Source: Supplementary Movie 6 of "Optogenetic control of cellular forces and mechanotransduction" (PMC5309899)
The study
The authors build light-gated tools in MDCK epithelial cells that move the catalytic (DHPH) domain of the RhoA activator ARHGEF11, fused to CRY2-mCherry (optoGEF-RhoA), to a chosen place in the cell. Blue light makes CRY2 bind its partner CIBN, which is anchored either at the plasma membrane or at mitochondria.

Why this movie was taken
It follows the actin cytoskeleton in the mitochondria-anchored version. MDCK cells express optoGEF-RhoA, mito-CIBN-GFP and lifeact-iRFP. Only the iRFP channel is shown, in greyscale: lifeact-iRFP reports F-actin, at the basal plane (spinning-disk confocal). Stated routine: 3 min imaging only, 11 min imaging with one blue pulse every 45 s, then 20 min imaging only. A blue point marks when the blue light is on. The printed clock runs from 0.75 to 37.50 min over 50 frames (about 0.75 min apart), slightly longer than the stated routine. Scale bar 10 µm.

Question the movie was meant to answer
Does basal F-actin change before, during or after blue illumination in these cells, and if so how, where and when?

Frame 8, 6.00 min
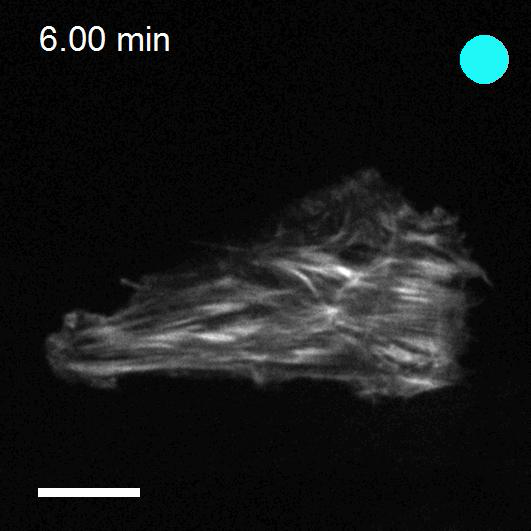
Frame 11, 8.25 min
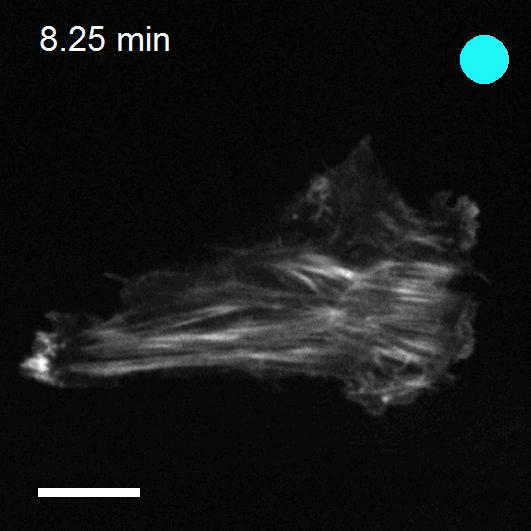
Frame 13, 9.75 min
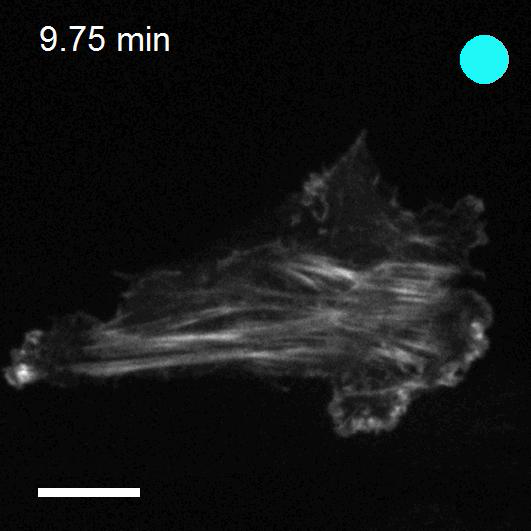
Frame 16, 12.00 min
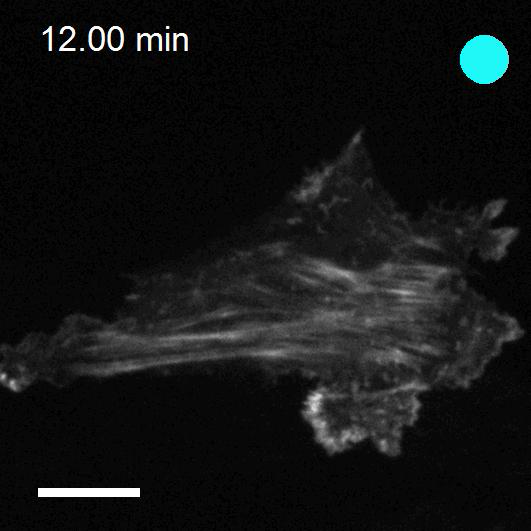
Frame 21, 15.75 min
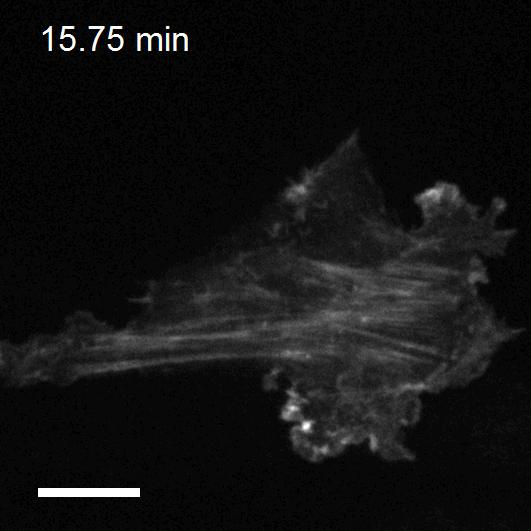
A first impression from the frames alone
Bundles pass through a long, straight state on the way down and perhaps again on the way up. Seen: before light the bundles are short, wavy and crossing. Between 4.50 and 6.00 min they become long, straight and parallel, and only then fade. On recovery (18.00-20.25 min) fine, long, nearly parallel filaments cross the centre first. They are replaced by short, wavy, bright bundles from 21.75 to 24.75 min. Established: in other cells, formin mDia activity without matching ROCK favours thin parallel fibres, while strong ROCK activity condenses bundles. Inference: bundle architecture may depend non-monotonically on RhoA, with long fibres at an intermediate level and short condensed ones at a high level. The notes treat the straightening only as loss of weaker mesh, which would not predict a similar stage during recovery. The recovery stage is fainter and less clear than the first.

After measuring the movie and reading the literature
Actin bundles straighten once, then slowly re-kink
In the one cell filmed, pulling a RhoA activator away to mitochondria made short kinked actin bundles straighten within minutes and stay fairly straight while they faded, and they grew more kinked as actin returned, with no clear second straight phase.

The evidence is one cell and one light cycle. No other movie shows actin with this construct, and RhoA, myosin and focal depth were not recorded, so any cause is inference.

Before light the basal actin is a mesh of short, bright, kinked bundles. The paper says cells of this type pull about 4.5-fold harder than controls. When light draws the activator to mitochondria, bundles from the narrow end to the centre straighten. Waviness in the neck-to-centre region falls from 11.2 to 8.1 degrees at 6.0 min and 4.8 at 9.75 min. Three of four overlapping regions more than halve; the right region changes little. Dimming and contrast controls do not create or hide this. Fading is not later: signal is down 8% at 6.0 min and 30% at 9.75 min.

A second straight stage on recovery is not supported. The neck is straightest at the end of light (15.0 min) and is still straight at 18.0 min, and its bundles run from light into dark in kymographs. What was read as a new stage is mostly the tail of the first, overlaid by returning fine actin. Against this reading, small dips of 1-2 degrees occur near 19.5-21 min in the neck and right regions, and order rises slightly. They are much smaller than the first straightening but do not fully exclude a weak second stage. The centre also remains less wavy than before light until late in the movie.

A non-monotonic RhoA dependence is therefore weakened. At equal actin signal, three of four regions are wavier on the way up than on the way down; the right region is not. In the paper's other cells the activator is captured within 10 seconds and traction levels off after about 5 minutes of light, so the straight phase lies near minimum traction. Lagging effectors could rescue the idea.

Simple unmasking is insufficient in the simulations run, although replacement of bundles contributes. Elongation begins too late, and calibrated flow shows lateral narrowing, not axial stretch. I infer, at about 45%, that falling contractility releases kinked nodes and bundles draw together. Raising RhoA in Movie 5 gave no opposite change.

The paper describes only loss and return of stress fibres and plots mean intensity; its Fig. 3c still at 5 min shows the straighter bundles without comment. Recoil of stress fibres after RhoA input ends, and straight bundles after blebbistatin washout, are known. What remains is modest. Deciding test: lifeact and myosin with traction and z-stacks in many cells at graded, steady light doses.

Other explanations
1) Non-monotonic RhoA dose (first reader): about 15%. For: thin parallel fibres as actin falls; small dips near 19.5-21 min. Against: no comparable second stage, hysteresis in 3 of 4 regions, and neck bundles straightest at the end of light (15.0 min), when GEF capture should be greatest. Not excluded if RhoA or its effectors lag.
2) Loss of weaker or oblique mesh, unmasking straight fibres: about 20% as main cause. For: crossing bundles vanish, signal falls. Against: the brightest pre-light ridges are themselves wavy; threshold subtraction or keeping strong ridges gives 11-16 deg, never 5. Orientation-selective removal, now run, gives 11.7, 16.3 and 28.6 deg for cut-offs of 30, 20 and 10 deg; the rise partly reflects mask edges, so only the 30 deg result is a fair test. Pixels on frame-12 fibres read 12.3 deg in frame 5.
3) Stretch by cell elongation: about 12%. For: long axis 433 to 482 px by 12.75 min, then shorter again. Against: waviness already falls at 5.25-6.0 min with an axis of 437-445 px; interior axial strain is about +1% then negative, with calibration bias under 0.2%.
4) Focus shift to another layer: about 8%; no z-stack.

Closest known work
Nearest opened: PMC5477492 (passages), local optogenetic RhoA in fibroblasts. Same: stress fibres recoil when RhoA input ends. Differs: local rise rather than global withdrawal; no straightening of kinked bundles in the passages read.
PMC3396643 (opened, passages), blebbistatin washout in REF52. Same: reversible loss of contractility, thin straight bundles by 5 min of recovery, numerous by 15 min; this resembles the claimed recovery stage. Differs: complete disassembly by drug, no wavy end state described.
PMC7877910 (opened, passages), myosin-dependent short cortical stress fibres. Same: short bundles need myosin activity. Differs: U2OS/MEF, no RhoA cycle.
Abstracts only, not opened: PMC9989885, PMC12113259. Searches for the mDia/ROCK balance gave no primary test to open.
Left as new: bundle straightening during withdrawal of an overexpressed RhoA activator, with a different path back, in one MDCK cell.

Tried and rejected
Low contrast or noise as the cause of straightening or of the missing second stage. Threshold and ridge-selective loss; orientation-selective loss (partly limited by mask edges). Axial stretch (calibrated). Skeleton length: too noisy late in light (5.9-11.4 um), supporting only. Generality across the cell: rejected, the right region shows no hysteresis. Movie 5 as a mirror test: no clear change. Checks were failed scripts, rewritten.

